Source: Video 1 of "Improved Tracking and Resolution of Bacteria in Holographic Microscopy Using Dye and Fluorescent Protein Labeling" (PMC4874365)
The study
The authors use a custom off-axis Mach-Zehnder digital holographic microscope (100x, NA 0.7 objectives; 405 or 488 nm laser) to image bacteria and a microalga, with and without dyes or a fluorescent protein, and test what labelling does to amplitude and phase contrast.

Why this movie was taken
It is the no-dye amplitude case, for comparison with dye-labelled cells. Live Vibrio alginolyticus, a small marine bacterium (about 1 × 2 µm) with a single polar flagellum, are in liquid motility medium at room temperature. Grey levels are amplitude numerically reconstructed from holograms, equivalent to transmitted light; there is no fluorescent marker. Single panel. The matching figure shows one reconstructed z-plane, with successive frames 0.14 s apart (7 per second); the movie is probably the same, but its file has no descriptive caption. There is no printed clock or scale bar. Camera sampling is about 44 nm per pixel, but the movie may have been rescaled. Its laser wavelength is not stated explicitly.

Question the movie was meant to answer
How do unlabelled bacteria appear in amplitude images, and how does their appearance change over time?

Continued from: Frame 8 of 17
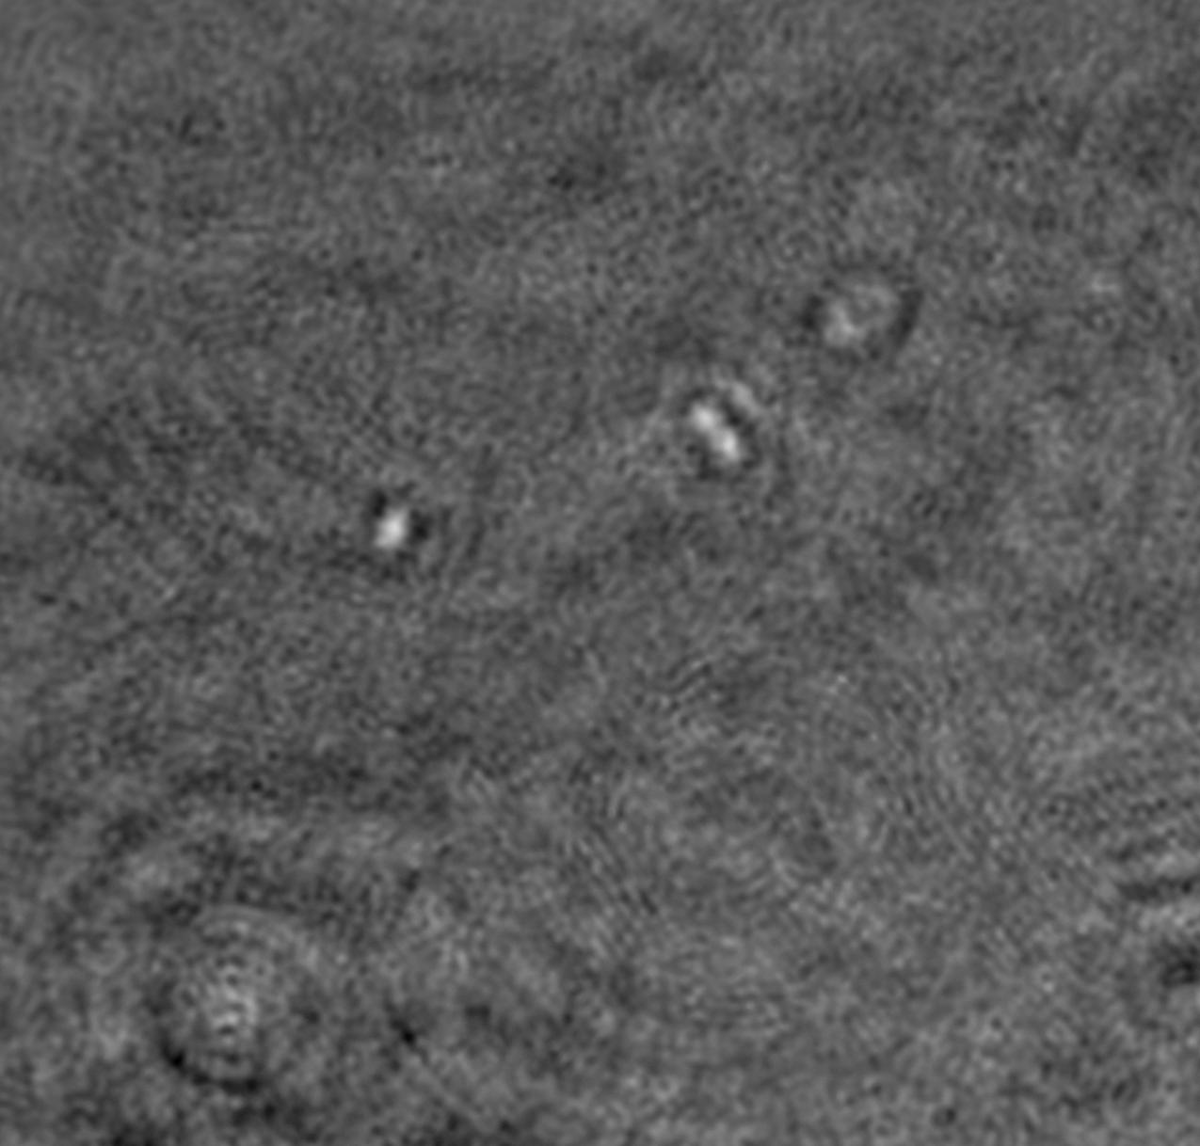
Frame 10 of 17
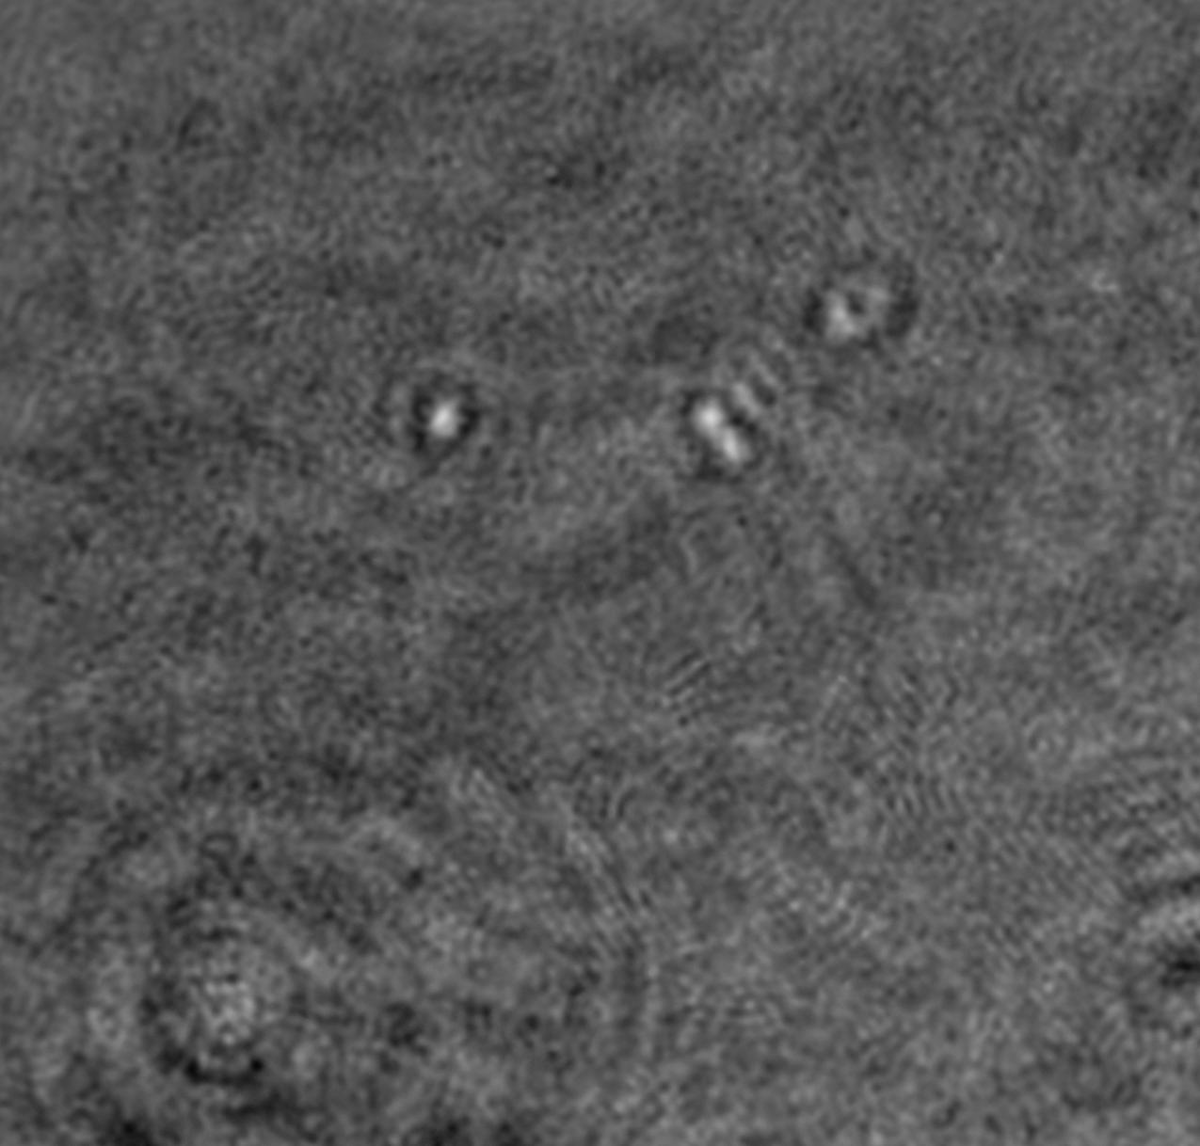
The swimming bacterium continues its run with little change of heading, moving about 5.5 µm along the line its long axis pointed before. At this size drag stops a cell almost instantly, with a coasting distance well under a nanometre, so the whole advance must be powered. Sodium ions are therefore presumably still flowing through the motor. No flick or lasting reversal is evident.

The intervening image is again an exact repeat, so the speed is near 38 µm/s, much as in the steps before. The steady pace leaves little room for an unseen reversal between images, which would have shortened the step.

The swimmer's body stays compact, but its dark patches now form a more complete rim, probably from a small change in depth or tilt.

The deep-lying second cell advances by roughly 8 µm on a course across the first swimmer's, its broad rings little changed in size, so it has probably kept to about the same depth.

The brighter cell of the pair stays in place and its two lobes hardly change. Its neighbour returns to a ring with a dark centre, a form seen before, so this is more likely a change of depth or tilt than a change inside the cell.

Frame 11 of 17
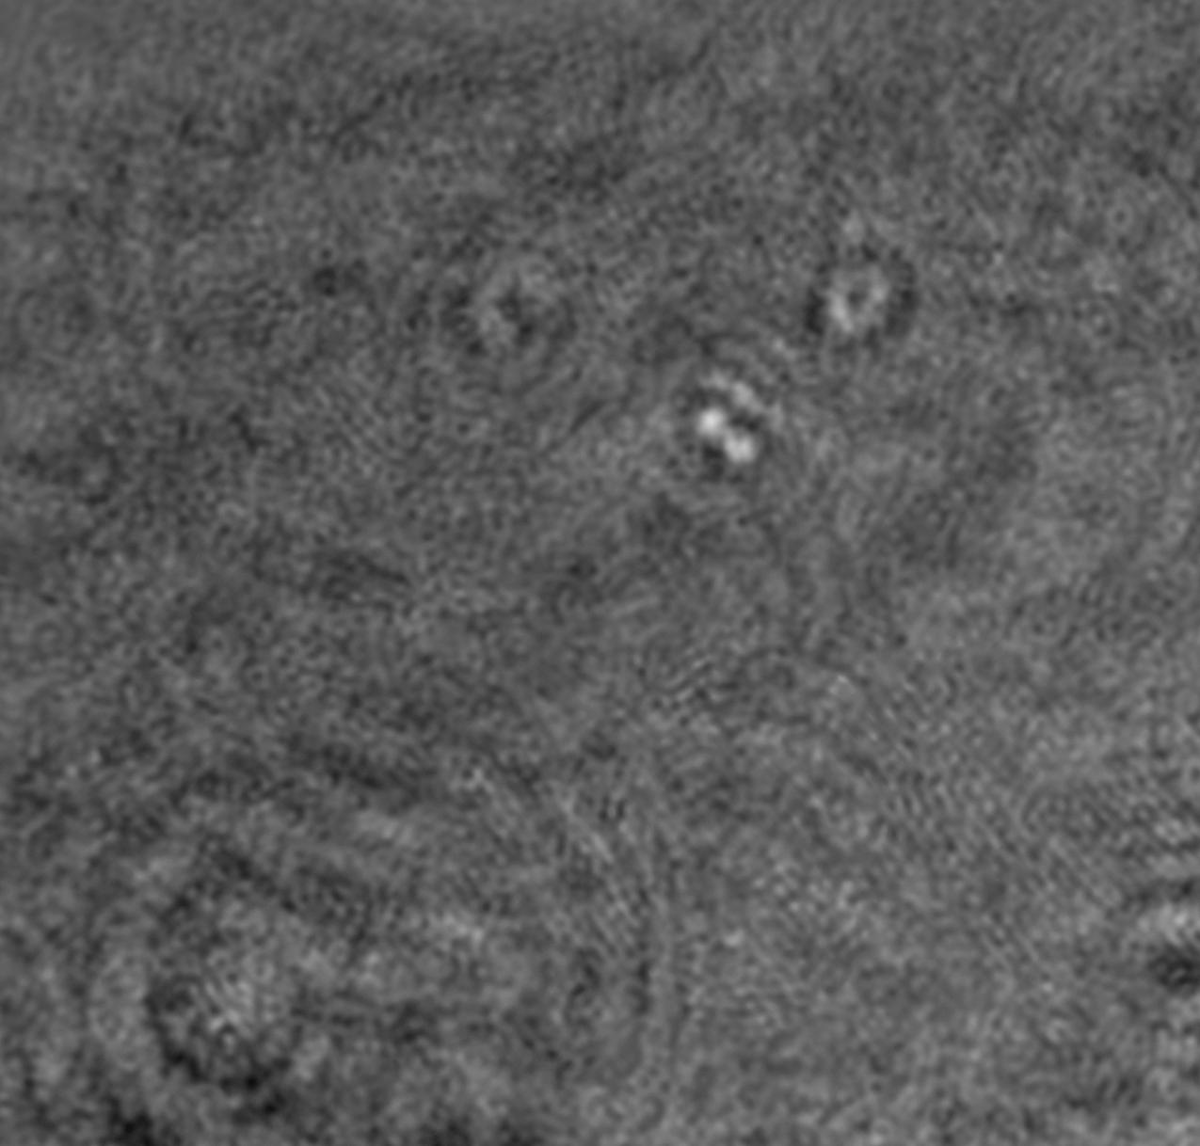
The swimming bacterium is probably now leaving the reconstructed plane while its flagellar motor keeps driving it. The best match for it is a faint ring with a dark centre, about 4.8 µm farther along the heading its body showed before, so no flick or reversal is evident. The step is slightly shorter than the earlier ones, about 33 µm/s if the interval and sampling hold.

The cell has not lost material. It absorbs little light, so a small climb or dive can turn a compact bright body into a weak ring, and a change of tilt could add to this. The image cannot say which way it moved in depth, but any such travel makes the in-plane speed a lower limit on its true speed.

The deep second cell, visible only as broad faint rings, moves on by about 7 µm in its own direction.

The fainter member of the pair shifts by about 0.3 µm upward along its recent drift as its ring becomes more even. Its brighter neighbour stays in place while its lobes separate a little more and turn by about 10°, consistent with slight rocking.

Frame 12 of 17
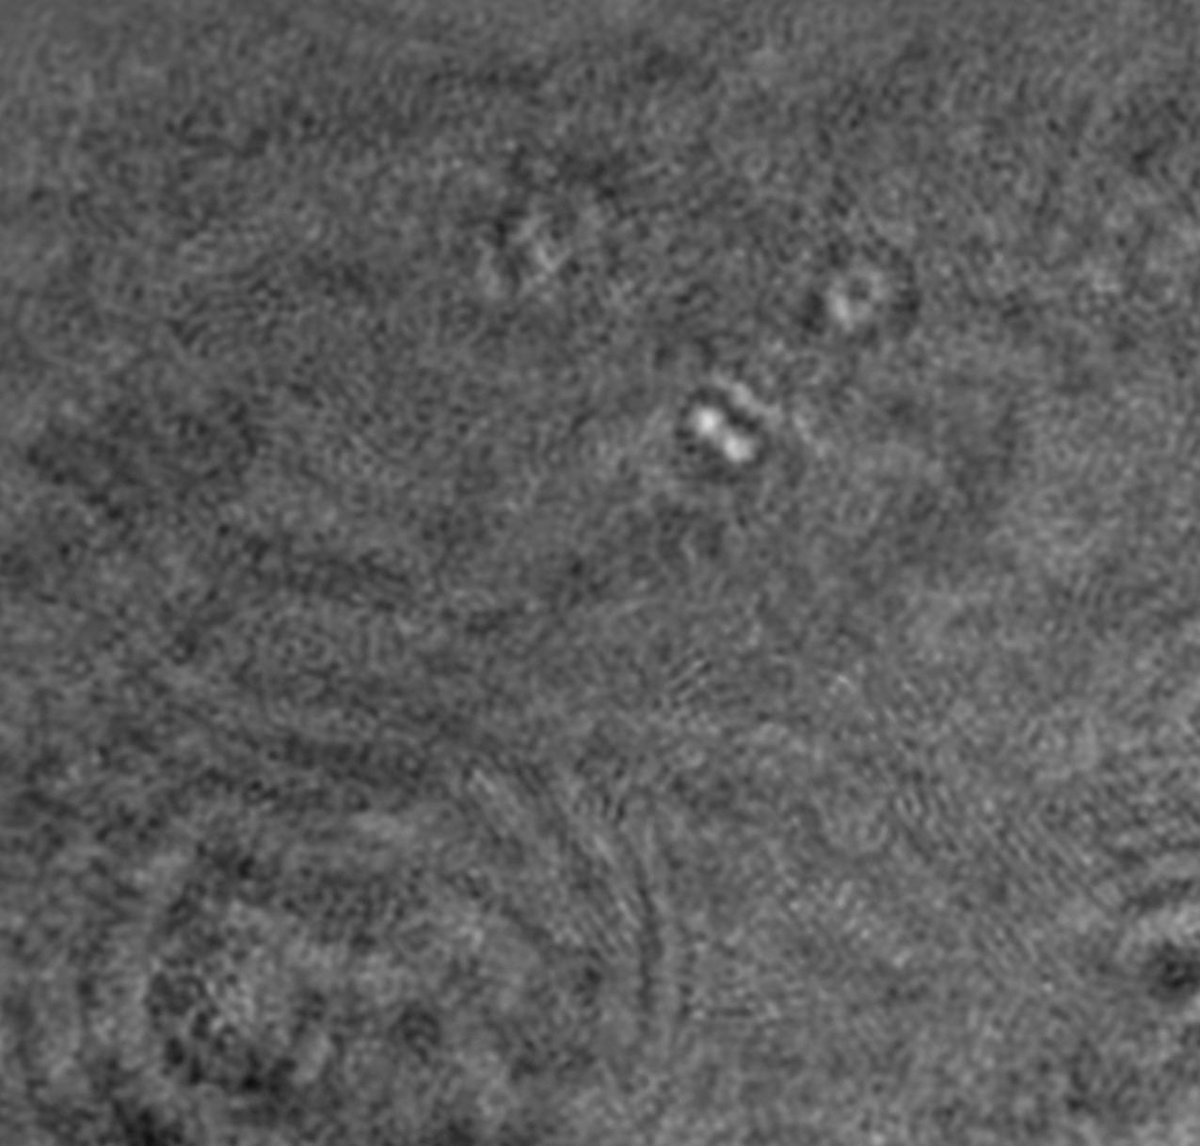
The swimming bacterium is probably still driving itself, but more of its travel now seems to be in depth. The best match for it is a broader, broken-up faint pattern about 4 µm farther along, bent by about 10° from its previous heading. Its continued advance supports identifying frame 11's ring as the swimmer. The step is again shorter, roughly 28 µm/s in the plane, while the cell's signal has spread further into the background. Both fit a rod at nearly constant speed angling more steeply through depth. A drop in motor speed could also shorten the step, and the faint pattern's centre is uncertain by perhaps half a micrometre. No reversal or flick is evident.

The deep-lying second cell keeps swimming, its faint rings advancing by about 7 µm, near 50 µm/s, away from the first swimmer's course.

The pair stays in place. The brighter cell's two lobes move slightly closer but remain distinct. Its neighbour keeps its ring form with slightly weaker contrast, so its depth and tilt have probably changed little.

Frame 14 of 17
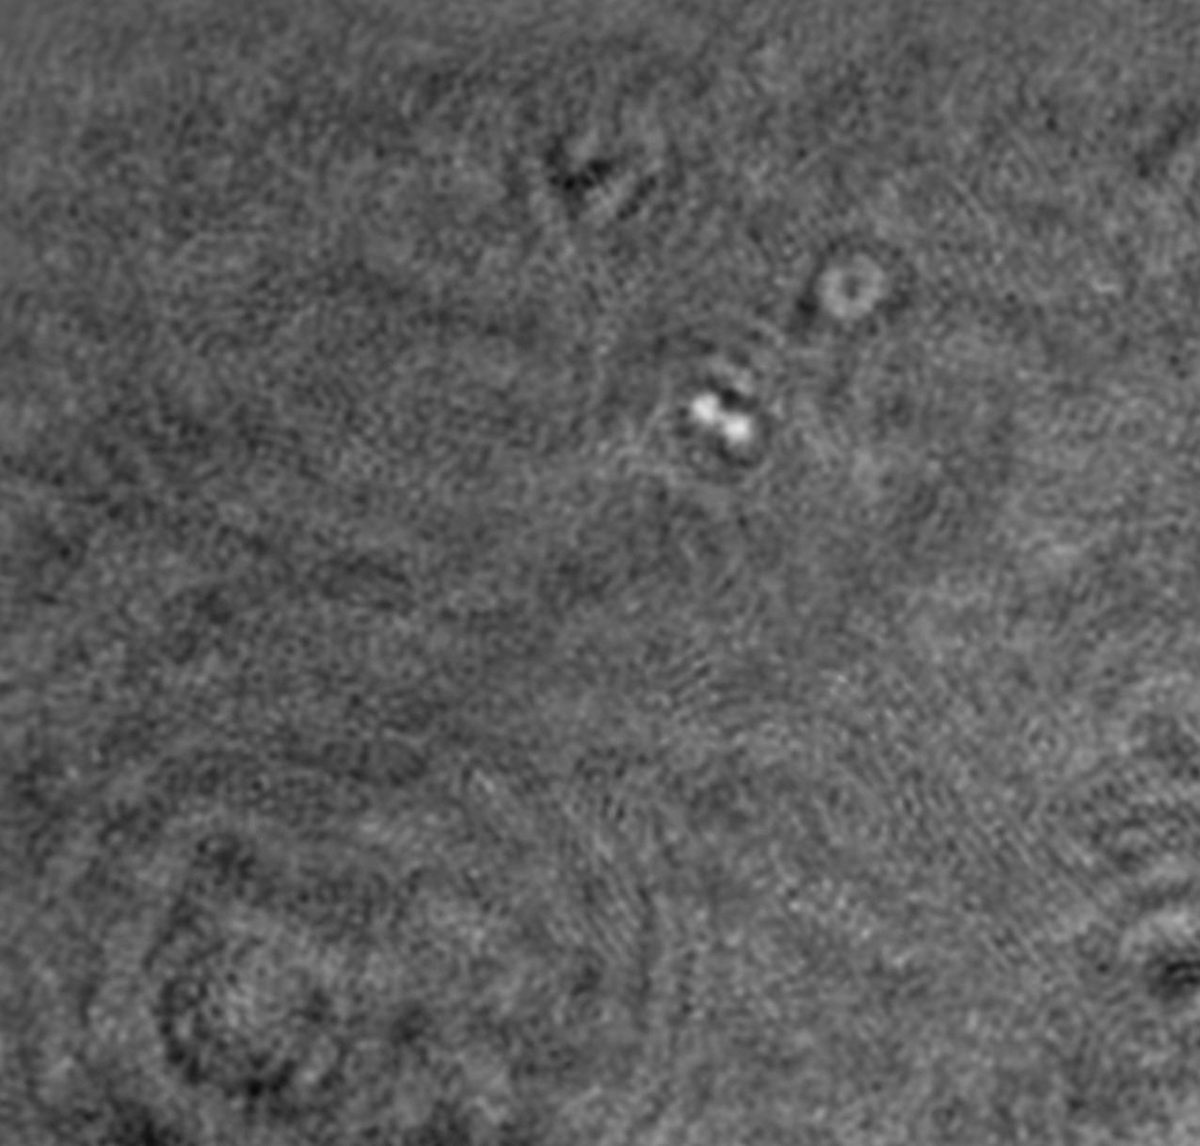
The swimming bacterium is probably still under power and away from the reconstructed plane. The best match for it is a patch with a dark core and bright stripes, about 4.4 µm on in broadly the same direction. That is about 30 µm/s in the plane, since the intervening image is an exact repeat. Another fairly short step supports a cell angling through depth, though weaker motor drive would look similar. Its bright signal has become largely dark, which defocus or tilt can do to a nearly transparent cell, so it does not show a loss of contents. The pattern's centre is too uncertain to call a turn.

The deep second cell has almost faded from view, and its position is now uncertain. Another pattern, dark-centred, is just appearing at the edge beyond the pair; one view cannot show whether it is moving.

The brighter cell of the pair shifts by about 0.7 µm and rotates roughly 15°, so my suggestion that it is attached looks weaker. Both changes are within Brownian range. Its neighbour shifts by 0.3–0.4 µm the same way, so slight local flow may contribute, and its ring becomes more even, probably through a change in tilt or depth.

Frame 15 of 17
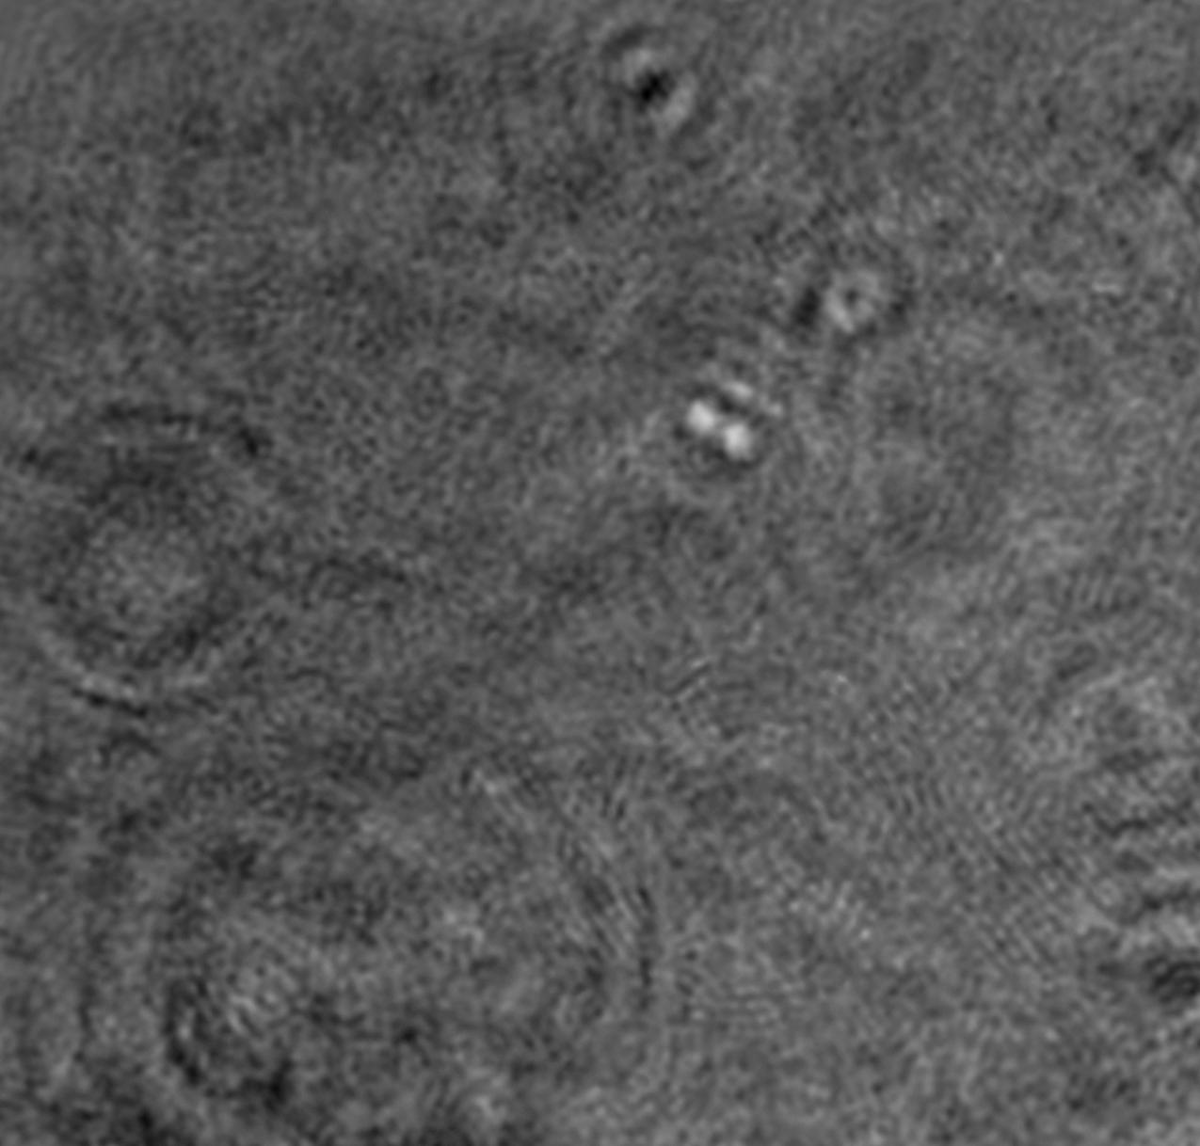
The swimming bacterium is still propelling itself, now about 5 µm farther on and with no reversal. That is near 36 µm/s in the plane at the assumed interval and scale, so the shorter steps before it do not point to a lasting loss of motor drive. Its pattern has tightened into a dark core between two bright caps. A nearly transparent cell can look bright on one side of focus, faint near it and dark on the other, so the swimmer may have crossed the plane rather than moving ever farther from it.

A broad ring has appeared well away from the swimmer, probably another motile cell entering far out of focus, though one frame cannot establish its motion. The dark-centred pattern at the edge beyond the pair has moved inward by about 2.5 µm, more than jostling should give in 0.14 s, so it may be a further slow swimmer.

Both members of the pair shift by 0.3–0.4 µm together, back toward where they were before the last step. That brief to-and-fro argues against steady drift, and the still background excludes camera movement. The brighter cell's lobes stay distinct, consistent with at most slight rocking.

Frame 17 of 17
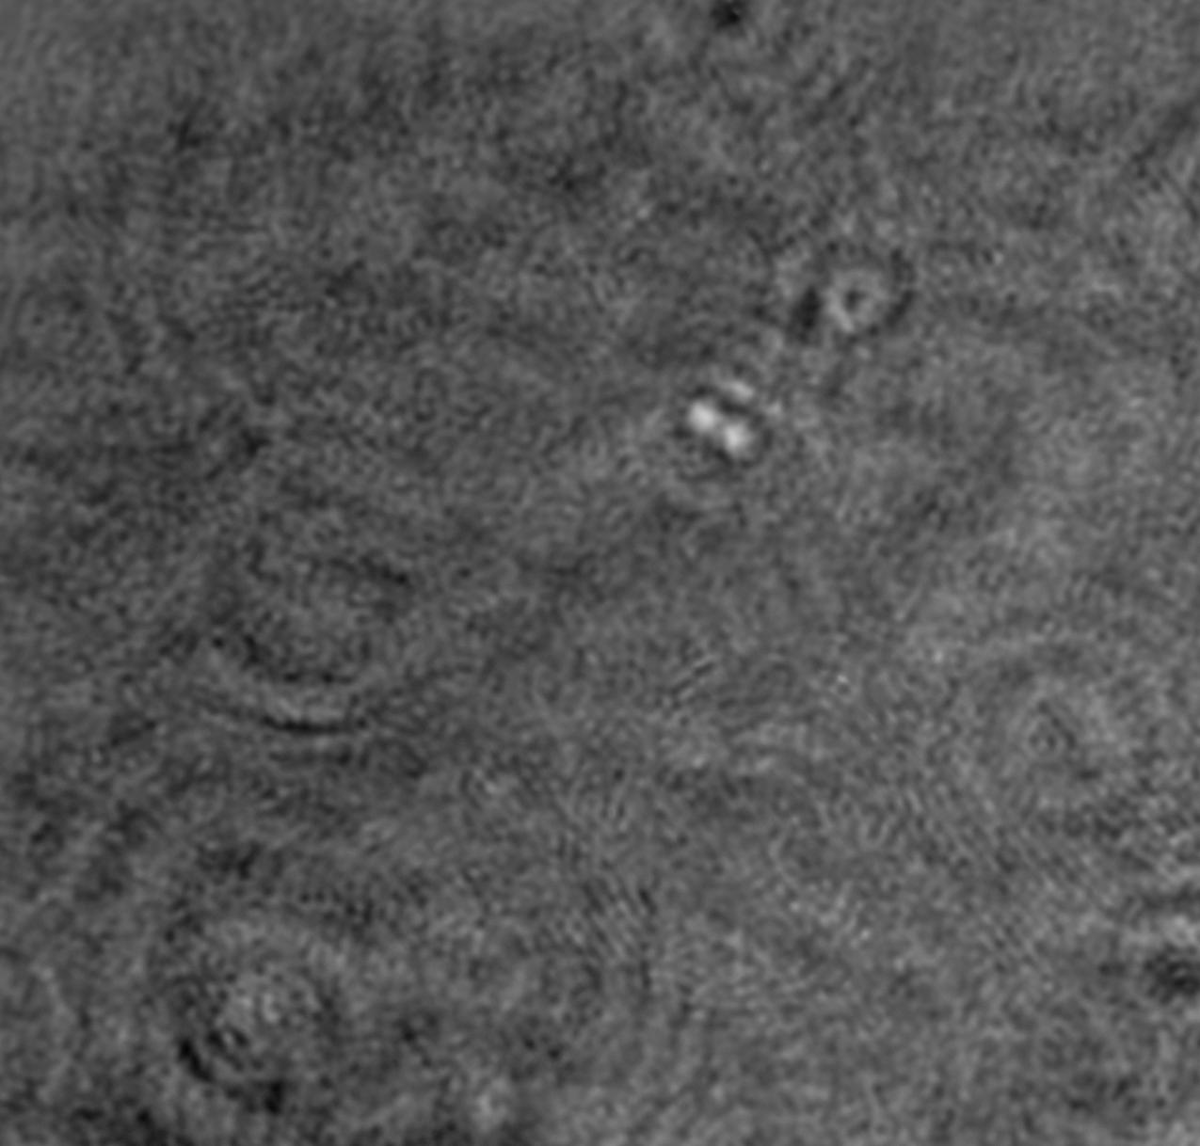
The second bacterium suggested by the broad ring is swimming too, most likely. Its pattern has moved about 7.5 µm, at roughly 50° to the first swimmer's direction, while the pair stays put. That is roughly 50 µm/s in the plane if the sampling and 0.14 s step hold, the intervening image being a repeat, and is near the species' reported average [PMC4640873]. Its ring also looks slightly smaller, so this cell may be approaching the reconstructed plane. The dark-centred pattern at the far edge advances another 2.5 µm, about 18 µm/s, in nearly the opposite direction to the ring. Such different headings, beside cells that do not travel, rule out one shared current and point to separately powered cells.

The first swimmer continues for almost 5 µm, near 33 µm/s, and is leaving the field with only its dark core visible. No reversal or flick is evident, so its run probably spans the movie.

Both pair members hold position and form. With their last shifts already undone, ordinary jostling is the simplest explanation.

